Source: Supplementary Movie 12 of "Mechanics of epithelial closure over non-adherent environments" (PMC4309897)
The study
The authors grow sheets of human HaCaT keratinocytes on fibronectin patterns that surround a round area cells cannot stick to (blocked with Pluronics), and study the mechanics of the cell sheet around and over such gaps.

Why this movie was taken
It is a laser-cutting test. A pulsed ultraviolet laser (355 nm) on a confocal microscope with a 40x water objective is aimed at actin bundles at the cell front of a partially closed gap, 150 µm in diameter according to the matching figure. Single panel: a grey transmitted-light image overlaid with red. Red probably marks the fibronectin-coated area, as in the paper's schematics, but the legend does not say so for this movie. The printed clock runs from 0.0 to 33.0 s over 31 frames, about 1.1 s apart. The exact moment of the cut is not stated. Scale bar 20 µm.

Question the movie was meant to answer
What, if anything, happens to the cell front after a local laser cut, where, and how quickly?

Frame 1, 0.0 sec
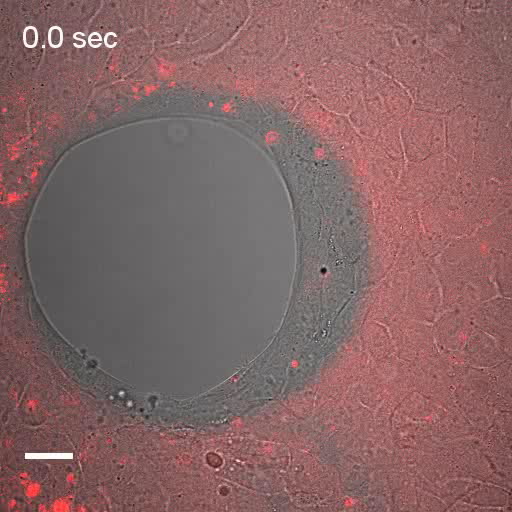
The keratinocytes form a continuous sheet that is closing over a round patch they cannot grip. On fibronectin, HaCaT cells can crawl by anchoring lamellipodia to the substrate. Over a Pluronics-blocked surface that option is largely lost, and in such gaps the front is known to advance mainly through actomyosin: bundles run along the edge from cell to cell, coupled through cadherin junctions, and myosin II tension in them pulls the margin inward like a purse string. The sheet behind is also under tension and resists. A laser cut tests this: if the bundle carries load, severing it should make the front recoil within seconds, fastest near the cut; a slack edge would barely move.

Here closure is partial and lopsided. If the red marks fibronectin, the cells have spread up to roughly 25–30 µm beyond it on one flank, while on the opposite flank the front still lies close to the adhesive border. The open gap is about 110–115 µm across. Its margin is smooth and gently arched, without obvious ruffling protrusions, as expected of an edge under line tension. Actin is unlabelled, so the cable itself is inferred. The front is unbroken, with no sign of a cut yet.

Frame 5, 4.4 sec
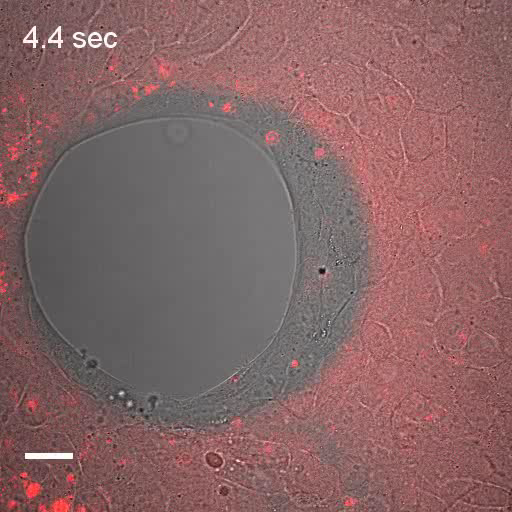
The cell front holds still over these 4.4 s: its outline stays smooth and unbroken, and neither the margin nor the cell borders behind it shift by more than the flicker between frames. Inward pull along the edge and resistance from the sheet are therefore close to balanced on this timescale. That does not mean the edge is slack, because a loaded cable in balance looks just as still. Nor does it mean closure has stopped: epithelial gaps of this kind typically close over hours, so even 10 µm per hour would move the front only about 0.01 µm here, far too little to see.

No part of the margin shows a notch, kink or local recoil. Most likely the laser has not yet fired, though a pulse that missed or failed to sever the bundle would look the same. This quiet stretch gives a baseline: displacement of a micrometre or more within a second or two would stand out clearly from normal closure.

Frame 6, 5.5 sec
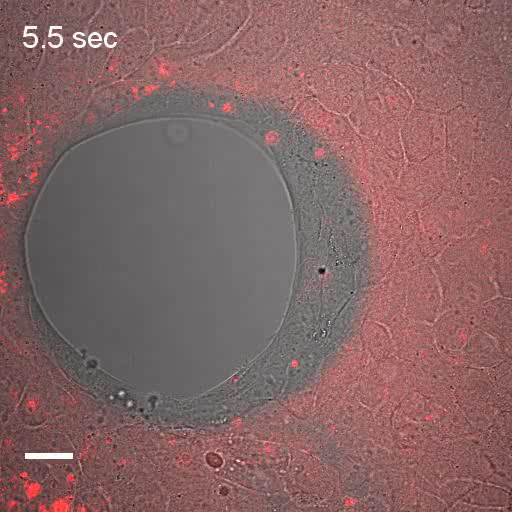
The cell front remains in mechanical balance: over this 1.1 s interval its outline does not move, and the junctions in the sheet behind it, both over the non-adherent strip and on the probable fibronectin, keep their positions. The granules and dark inclusions inside the cells that bridge the strip also stay put, so there is no sign of flow or strain hidden behind a still edge.

That matters for the test, because a severed load-bearing bundle would be expected to shift the nearby cytoplasm and cell borders as well as the margin. With none of these moving, the tension-bearing structures have probably not yet been cut, although an ineffective pulse still cannot be excluded. The quiet baseline now extends to 5.5 s.

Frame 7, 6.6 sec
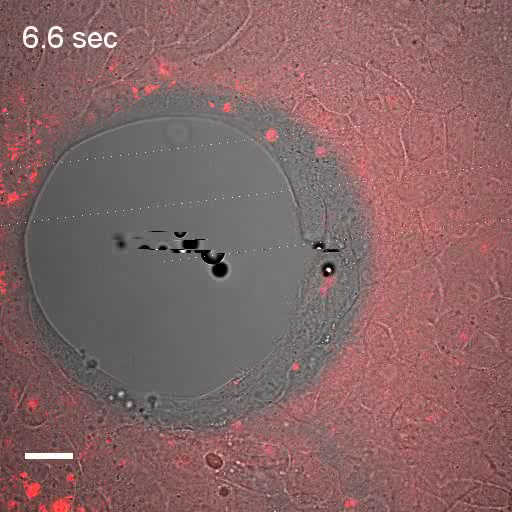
The laser cuts the cell front between 5.5 and 6.6 s, and the front yields at once, so the stillness before was a loaded balance rather than slack. On the flank bridging the non-adherent strip, the smooth margin breaks into a sharp notch about 4 µm deep, and the margin has retreated roughly 2 µm some 15–20 µm from it. Cavitation bubbles appear over the open surface and also in the strip, up to about 15 µm behind the margin, so the pulses may have damaged more than an edge bundle.

The strip shifts 1–2 µm along the margin away from the cut on both sides, as expected if severed ends retract. The pull also reaches cells on the probable fibronectin: beside the cut they shift outward by nearly 1 µm, fading to about 0.4 µm some 30–45 µm farther back, so adhesion weakens the recoil but does not stop it. The opposite front holds.

If the image was scanned line by line, lines recorded before the first pulse flashes are unmoved and those just after already displaced, which puts the response within roughly a tenth of a second. Shock or bubble pressure could also push the edge; such a push should rebound at least partly, whereas tension release should persist or grow.

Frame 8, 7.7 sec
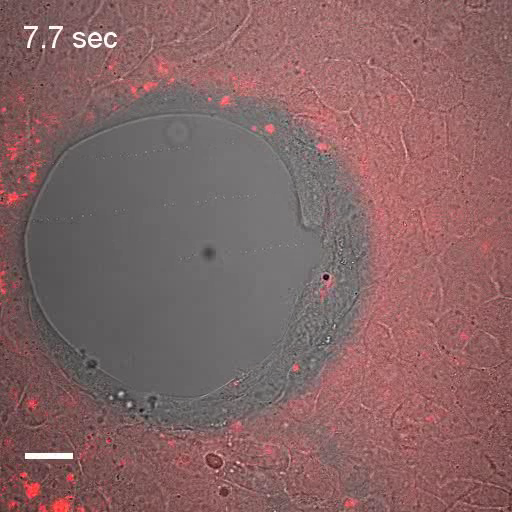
The severed front keeps opening after most of the cavitation bubbles have vanished, which favours release of stored tension over a bubble push. On the side toward the crisp margin, the cut end has become a blunt stump and has slid roughly 5 µm farther along the margin. A bay about 15 µm wide now separates it from the front on the other side, though some of that may be tissue destroyed by the pulse.

The retraction runs mostly along the edge, as expected if a contractile actomyosin bundle was cut and its free end is pulled back by the rest. Inclusions in the strip up to about 65 µm away on the stump side shift 2–3 µm in the same direction. On the other side, the dark inclusion beside the cut moves about 1.4 µm and a marker 50 µm away only about 0.5 µm, but that side had already moved over 1 µm when the last frame was recorded. Counted from before the cut, the suspended tissue has recoiled on both sides, about twice as far on the stump side.

The strain also spreads through the anchored sheet. Compared with before the cut, cells just behind the adhesive border have moved outward by about 1 µm and cells 45–60 µm farther back by about 0.5 µm, while the opposite front has shifted no more than about 0.2 µm.

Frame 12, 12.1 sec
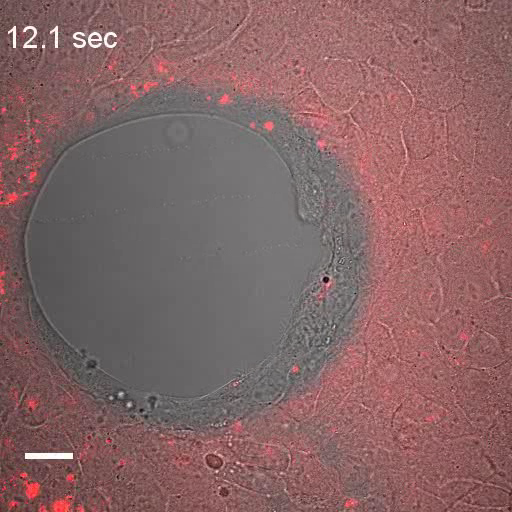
The cut front is still relaxing, but more slowly each second, as expected of a viscoelastic sheet that has lost a load-bearing edge: a fast elastic recoil, then a creep set by cytoplasmic friction and stretched junctions. The stump retracts another 3 µm or so along the margin, over a third of it in the first 1.1 s, and becomes shorter and blunter, probably as its cortex and remaining actomyosin pull it in. Inclusions 45–50 µm away on that side follow by just over 1 µm. On the other side the dark inclusion slips about 1.2 µm away from the cut and a marker farther along about half as much.

Tissue directly behind the bay moves differently. Its granules and a nearby cell border were displaced outward at the cut and now drift about 0.3–0.7 µm back toward the gap. A rebounding bubble push could do this, but so could a curved strip straightening as it takes over hoop tension. The retraction along the margin does not reverse, so tension release remains the better explanation for that part.

The cytoplasm on both flanks of the cut looks more coarsely granular, perhaps because the relaxed tissue thickens or shifts in height. The bay gains a clearer edge but hardly deepens, and anchored cells farther back move only about 0.1–0.3 µm or less. The bay shows no resealing yet.

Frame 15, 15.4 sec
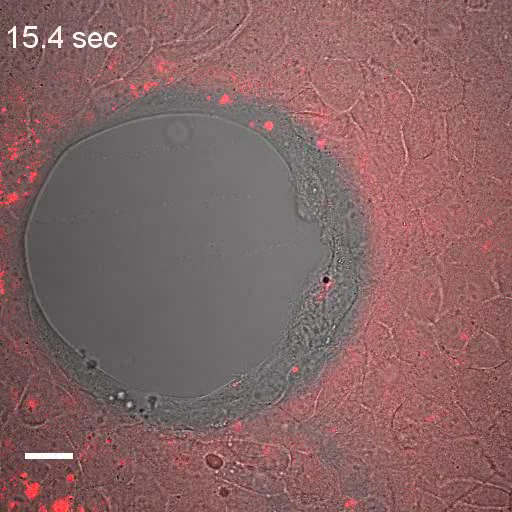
The cut front is approaching a new force balance about 9 to 10 s after the pulse, but is still creeping. The blunt stump retracts another 0.6–0.9 µm over these 3.3 s, compared with roughly 3 µm over the previous 4.4 s, while the dark inclusion across the bay moves less than 0.2 µm. The recoil was therefore fast at first and has slowed to about a quarter of a micrometre per second or less, as expected when stored elastic tension drains against viscous drag and the remaining structures take up the load.

The bay stops short of the adhesive border, leaving a strip about 15–20 µm wide that still bridges the non-adherent surface. Losing one stretch of edge does not collapse this suspended tissue, probably because cell junctions, cortex and anchorage on the probable fibronectin still support it. The strip drifts another 0.1–0.2 µm toward the gap, which fits a curved band straightening under load.

The bay wall carries a small rounded bulge, perhaps damaged material or a bleb, but the two cut sides do not draw together. Any rebuilding of the actin cable would probably need minutes.

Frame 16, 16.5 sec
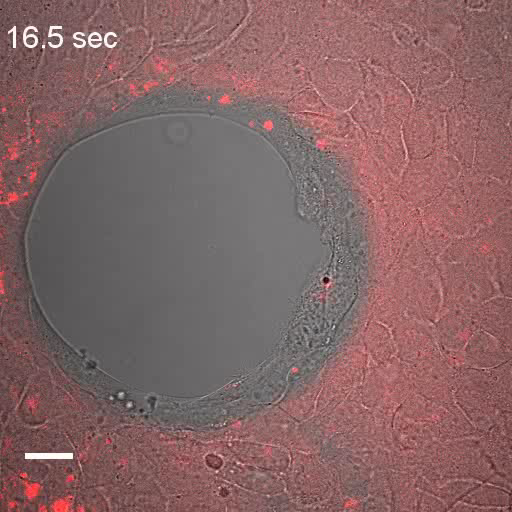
The cut front moves very little over this 1.1 s: the blunt stump slips by at most 0.2 µm, and the dark inclusion across the bay, the deepest part of the bay and the anchored cell borders shift by less than that. This fits a spent fast recoil, about 10 s after the pulse, with at most a slow creep left. The tension still in the tissue is now probably carried by the intact strip behind the bay, its junctions and the anchored cells on the probable fibronectin.

The cells flanking the cut have changed inside. Their cytoplasm is clearly more coarsely granular than before the cut, on the stump and on the other flank alike, while tissue on the far side of the gap looks as it did. Granules may be packed more closely as the unloaded tissue shortens and thickens, or the suspended cells may have changed height and come into focus; swelling vesicles after injury are a further possibility.

The bay remains open, its sides do not draw together, and the small rounded bulge on its wall persists.

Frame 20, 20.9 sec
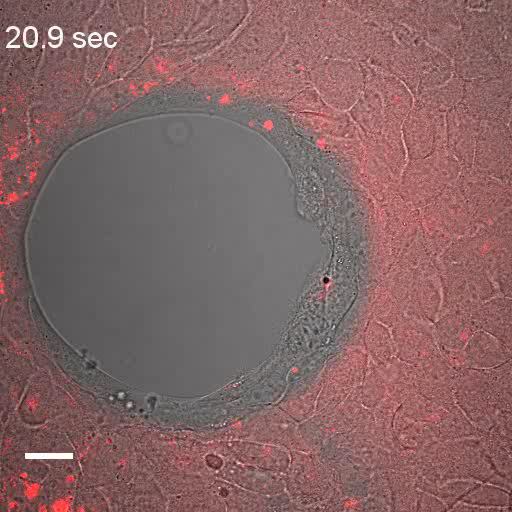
The cut front is almost at rest but still relaxing, now about 14 to 15 s after the pulse. The blunt stump and its granules creep another 0.4–0.5 µm along the margin over these 4.4 s, about 0.1 µm per second, roughly half the pace seen just before 15.4 s. The dark inclusion across the bay and the bay's deepest point move by 0.1 µm or less. The lingering motion on the stump side suggests that load is still passing slowly from the lost edge to cortex, junctions and cytoplasm there.

No stream of cytoplasm enters the gap. The cells bordering the cut have therefore probably resealed their membranes, or only the cell part hit by the laser was lost; without a dye-entry test this is a guess. In cut Dictyostelium cells, dye leakage stops within 2–3 s (PMC4197445), so early resealing would not be surprising.

The bay is neither narrowing nor rounding up. In other wounded cells and epithelia, new actomyosin gathers at a cut edge over tens of seconds to minutes, so active repair could have begun here without yet moving the margin.

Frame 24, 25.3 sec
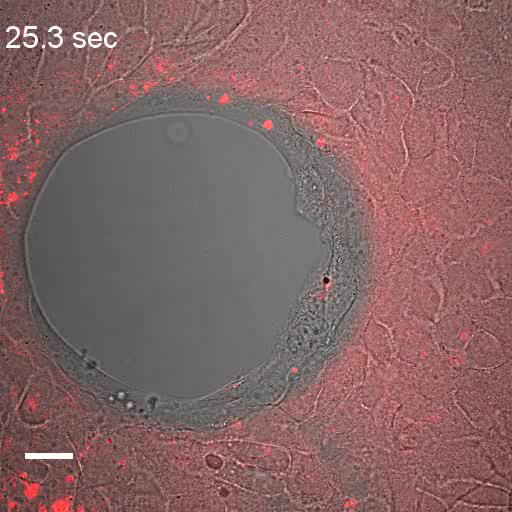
The cut tissue is close to its new balance, about 19 s after the pulse, with a faint creep remaining. Over these 4.4 s the stump slips another 0.4–0.5 µm and inclusions farther along that flank 0.2–0.3 µm, while the dark inclusion across the bay and the bay's deepest point move by about 0.1 µm or less. There is no closure.

The intact remainder of the front keeps its smooth, arched outline instead of slackening into folds, but it did not all hold still. Since the cut it has retreated in a graded way: about 2.5 µm some 60 µm along the margin on the stump side, about 1 µm at 90 µm, and 0.2 µm or less on the opposite front. A freely sliding ring cut at one place should lose tension all the way round. The fading retreat suggests that the actomyosin edge is tied along its length to junctions, cortex and, through the cells behind, to the probable fibronectin, so most of the tension loss stays near the cut. A still outline cannot measure the tension that remains.

The bay shows no new protrusion or drawing together, so any repair is still too slow or too early to see.

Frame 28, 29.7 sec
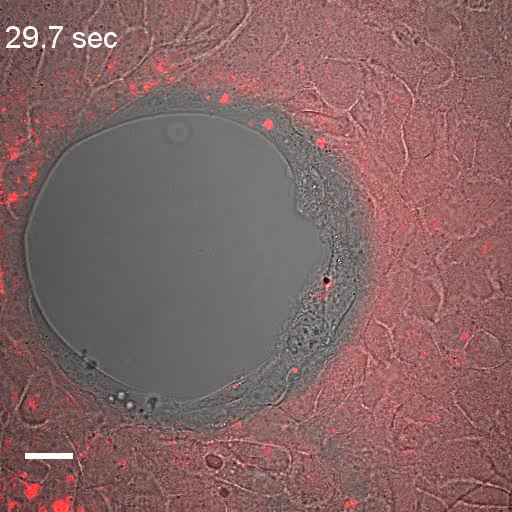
The cut front creeps ever more slowly about 23 to 24 s after the pulse. The stump moves a further 0.2–0.3 µm over these 4.4 s, while the dark inclusion across the bay and the granules in the strip behind it shift by no more than about 0.1 µm, so the tissue is not tearing further.

The bay keeps its angular corner beside the stump, while the uncut margin remains smoothly arched. A continuous contractile cable around the new edge would be expected to pull that corner into a smoother curve, so the cells have probably not yet rebuilt one across the cut. A weak or newly forming cable could still be held in check by the cortex and by drag in the surrounding cytoplasm. Actin is unlabelled, so recruitment of actin and myosin to the wound, which in other epithelia can precede visible closure, could be under way unseen.

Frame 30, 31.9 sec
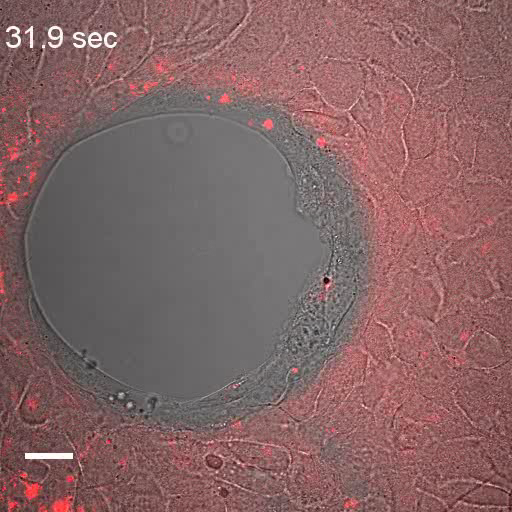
The cut front shows almost no change over these 2.2 s, about 25 to 26 s after the pulse. The stump moves by 0.2 µm or less, the dark inclusion across the bay, the bay's deepest point and the cell borders on the probable fibronectin by less still, and the bay's corner stays angular. Repair therefore still shows no visible effect on the margin.

The slow phase is not a true standstill: since 16.5 s the stump has crept about 1.3 µm in all, far less than the several micrometres it covered in the first few seconds, and at a falling pace. The suspended tissue thus behaves like a viscoelastic solid, in which elastic elements set a limit and slower rearrangement of cytoskeleton and junctions approaches it. Those structures probably now carry whatever load remains. The recoil shows that the front was under tension, but not how much, because its speed also depends on drag and stiffness that this movie does not measure.

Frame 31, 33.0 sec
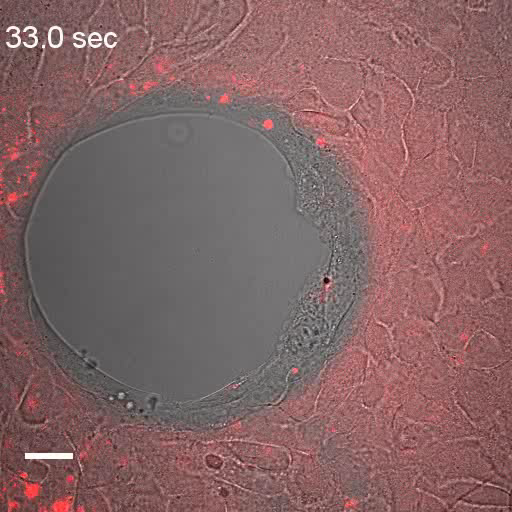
The cut front ends the movie close to a new balance, about 27 s after the pulse: over this last 1.1 s the blunt stump, the dark inclusion, the angular bay and the anchored cell borders move by about 0.1 µm or less.

The movie's answer is that the front carried tension. Cutting it brought micrometre-scale recoil within one frame, a slowing creep over the next ten seconds, then a still slower creep of the stump, with no visible repair. The recoil was strongest beside the cut and ran mainly along the margin, which fits line tension in an actomyosin bundle better than a purely inward-outward pull by the sheet. Cells anchored near the cut also moved by up to about a micrometre, so the load was shared with the sheet behind and the damage was graded rather than sharply confined.

With actin unlabelled, and with bubbles formed well behind the margin, the pulse may also have cut cortex and membrane, so the share borne by the bundle alone remains unresolved. A matching cut away from the edge or under myosin inhibition would help separate them.

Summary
The keratinocyte sheet bridges a surface it cannot grip. It is anchored to the probable fibronectin behind, and its free edge probably carries tension in an actomyosin cable (actin is unlabelled). From 0 to 5.5 s these forces balanced and nothing moved. The pulses came between 5.5 and 6.6 s. The margin broke at once, and between 6.6 and 7.7 s the stump slid about 5 µm along the edge. It retracted another 3 µm by 12.1 s, under 1 µm more by 15.4 s, and then crept about 1.4 µm up to 33.0 s.

Puncta in the suspended tissue about 50 µm from the cut moved away from it on both sides, by 5–6 µm on the stump side and 3 µm on the other; the dark inclusion moved about 4.4 µm. Anchored cells next to the cut moved outward by about 1 µm, cells 45–60 µm farther back by about 0.5 µm, and the opposite front by 0.2 µm or less. The cut flanks became more coarsely granular. The bay stayed open and angular.

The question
The movie clearly shows that a local cut makes the front recoil, and where. The frames at 5.5 and 6.6 s bracket the response; if the image was scanned line by line, it began within roughly a tenth of a second of the first pulse flashes. Retraction is fastest at 6.6–7.7 s and slows steadily afterwards. It is greatest beside the cut, runs mainly along the margin on both sides, and fades with distance without stopping at the adhesive border. The final bay lies roughly 11–14 µm beyond the original front.

Speed is answered only partly. The apparent stump speed, about 5 µm/s, is a rough average that may include destroyed tissue. A related study of MDCK gaps used the recoil speed of a cut edge cable as a first approximation of its tension (PMC4510701). Here, bubbles up to 15 µm behind the margin mean that more than the bundle may have been cut.

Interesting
1. Suspended tissue recoiled about twice as far on one side as on the other at similar distances. The cable, junctions or drag may differ between neighbouring cells. I am fairly sure of the asymmetry, but not of its cause. Repeated cuts with labelled actin and E-cadherin, with and without blebbistatin, would test it.

2. Tissue directly behind the bay was displaced outward at the cut, then drifted roughly 1 µm back toward the gap. This could be a rebounding bubble push, or a curved strip straightening as it takes over hoop tension. The drift is clear, its cause is a guess. A cut without visible bubbles, or a second cut through the strip, would separate them.

3. Bright puncta over the non-adherent strip moved with the cells, while the border of the probable fibronectin beside the cut did not visibly shift. If their signal is fibronectin, cells may have internalised it or carried it off the pattern; autofluorescent or attached debris is an alternative. One punctum changed from a blurred ring to a sharp spot at the cut while distant ones did not, so the suspended tissue probably also moved in height. Confocal stacks through a cut and staining for α5 integrin and lysosomes would help.

